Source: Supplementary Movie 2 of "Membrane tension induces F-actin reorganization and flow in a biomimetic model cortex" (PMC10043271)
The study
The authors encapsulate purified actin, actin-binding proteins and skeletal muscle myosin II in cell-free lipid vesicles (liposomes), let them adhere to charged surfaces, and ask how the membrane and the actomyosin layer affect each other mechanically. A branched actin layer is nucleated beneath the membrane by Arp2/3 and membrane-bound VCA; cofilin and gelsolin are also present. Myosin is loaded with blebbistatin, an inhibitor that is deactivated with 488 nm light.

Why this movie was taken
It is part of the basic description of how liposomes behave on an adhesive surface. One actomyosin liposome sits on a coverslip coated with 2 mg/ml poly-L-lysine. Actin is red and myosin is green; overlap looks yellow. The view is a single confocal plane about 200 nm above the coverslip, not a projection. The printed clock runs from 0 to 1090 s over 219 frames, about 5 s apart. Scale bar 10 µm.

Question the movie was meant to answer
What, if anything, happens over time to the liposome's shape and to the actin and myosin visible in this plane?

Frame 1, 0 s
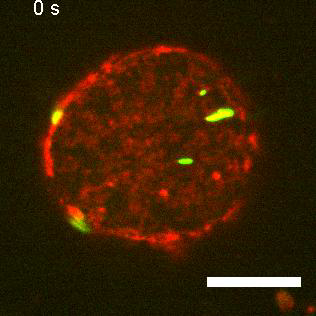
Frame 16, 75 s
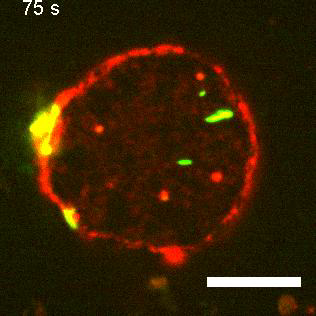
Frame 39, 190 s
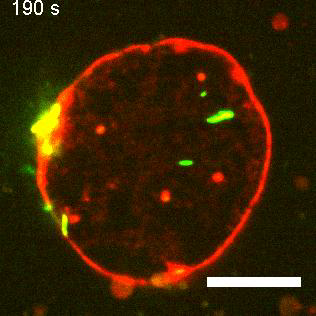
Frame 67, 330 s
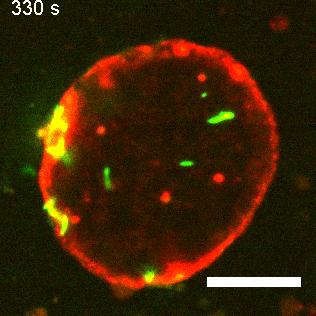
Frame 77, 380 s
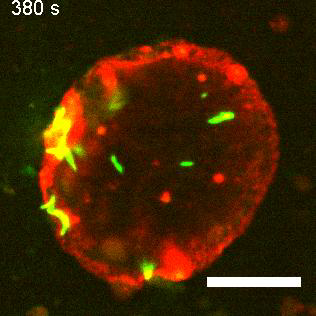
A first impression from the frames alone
Basal actin clears and the rim strengthens before most of the spreading. Seen: from about 15 to 75 s the mottled basal actin loses more than half its signal, the rim brightens and closes gaps, and a few fixed actin spots form or brighten. Basal myosin rods stay sharp in the same plane, so a simple focus change or bleaching does not explain it. The main edge advance comes later, at about 120-170 s. Inference: the clearing may be a mechanical or biochemical step that precedes spreading, such as outward flow, tension-driven detachment, or disassembly below with regrowth at the edge. It could leave a weakly supported base that then lets the membrane advance. The background predicts nothing this fast or this early.

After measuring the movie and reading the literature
Actin under the liposome fades before most spreading
In one artificial cell settling on a sticky surface, most of the actin on its underside fades in place within about 100 seconds while bright spots and parts of the rim grow, and most of the outward spreading follows about a minute later; the paper already reports and plots this fading in sister liposomes, and in the two sister movies where we could test it, no gradual spreading followed.

First, what could not be tested: with one plane, no transmitted light and no marked actin, this movie cannot separate disassembly from a slight lift of the layer, or show cause. The one available test of the reader's larger idea, whether spreading follows clearing in sister liposomes, came out against it: 0 of 2.

What is seen is clear. In this liposome the mottled actin on the underside loses 62% of its signal within about 100 s, half of it by about 45-50 s. Bleaching or simple defocus does not fit: myosin rods in the same plane stay sharp, and four fixed actin spots grow. The texture fades where it lies; it does not slide outwards, and centre and outer base fade together. That favours loss in place over the outward flow the reader suggested. Against a closed account, the ring gains only about 45% of what the base loses, and an outside object dims by 10-20%.

The timing holds in this one liposome. At 75 s the base has completed 79% of its loss, but the outline only 22-34% of its growth across eight outline settings, or 6-24% without the left cluster; half-times differ by 55-80 s. But spreading starts during the clearing, and rim brightening is uneven: left early, right and lower-left mostly later. The base clears almost at once, whereas sectors advance at very different times, which argues against a local trigger.

Fading with peripheral brightening recurs in Movies 5 and 6 (2 of 5 opened). There the edge stays still or shrinks slightly, most rim brightening comes before the centre fades, and the liposome then ruptures. Movie 7, without Arp2/3, cofilin or gelsolin, shows only a slow decline before rupture, but is a single liposome under different coating.

The paper reports the event itself: actin falls centrally and rises peripherally, in Fig. 4f-h (N=6, 100 +/- 14 s), interpreted as central disassembly and re-assembly near the contact line, with spots explained by ATP entering a tension-leaky membrane. Supplementary Fig. 1A, apparently this liposome, starts after the clearing. Supplementary Figs 6 and 8 do not show it. What remains unreported is the order in one liposome. A similar rapid loss at a contact is known in T cells. Overall: a real event, already in the paper, with a small timing detail that did not generalise.

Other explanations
(1) Slight lift of the basal actin layer, or slow focus drift: about 15%. For: single plane, rim sharpens, outside object dims 10-20%, rod 3 dims slightly. Against: rods and spots stay sharp or grow, and the same rods are still in focus when the roof arrives. Selective lift of actin by a few hundred nm is not excluded.
(2) Outward flow of the layer: about 5%. Against: no outward displacement, no centre-first clearing. No known outward flow was available as a positive control.
(3) Photobleaching: under 3%. Against: sigmoid onset, growing spots and rim.
(4) Display scaling or splicing: under 2%. Background constant, no repeated frames.
(5) Clearing permits or drives the edge advance: about 5%, overlapping with the best explanation. For: order in 1 liposome, robust to outline. Against: 0 of 2 sister liposomes spread after clearing; base clears almost at once everywhere while sectors advance at 35 to 135 s; early spreading overlaps the clearing.

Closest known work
Nearest: PMC10043271 (source, opened): same event, same system, measured. What is left as new is only the order in one liposome: basal loss leads most area gain by about 55-80 s. PMC4448150 (opened, passages): actin depletes across the T-cell synapse within 1 min of contact; a living cell, with rearward flow and lipid signalling. PMC6301914 (opened, passages): cortex vesicles adhere strongly only if the cortex is actively remodelled; consistent with a stiff cortex limiting spreading, but no basal clearing in the passages read. PMC11236970 (opened, passages): later cortex liposomes from the same group; nothing on basal clearing in the passages. Murrell 2011 (spreading of biomimetic cortices) seen only as a reference, not opened.

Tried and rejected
Two outline methods failed and their area numbers were discarded: a filled threshold mask collapsed in frames 19 and 28, and an inside-out search locked onto the dark base, giving a falling area. The outside-edge outline was repeated with four thresholds and two centres. Outward flow was sought and not found. Spreading after clearing was sought in Movies 5 and 6 and not found. Movie 9's step was not used because its background also steps down. Supplementary Fig. 6 was dropped as support once opened.

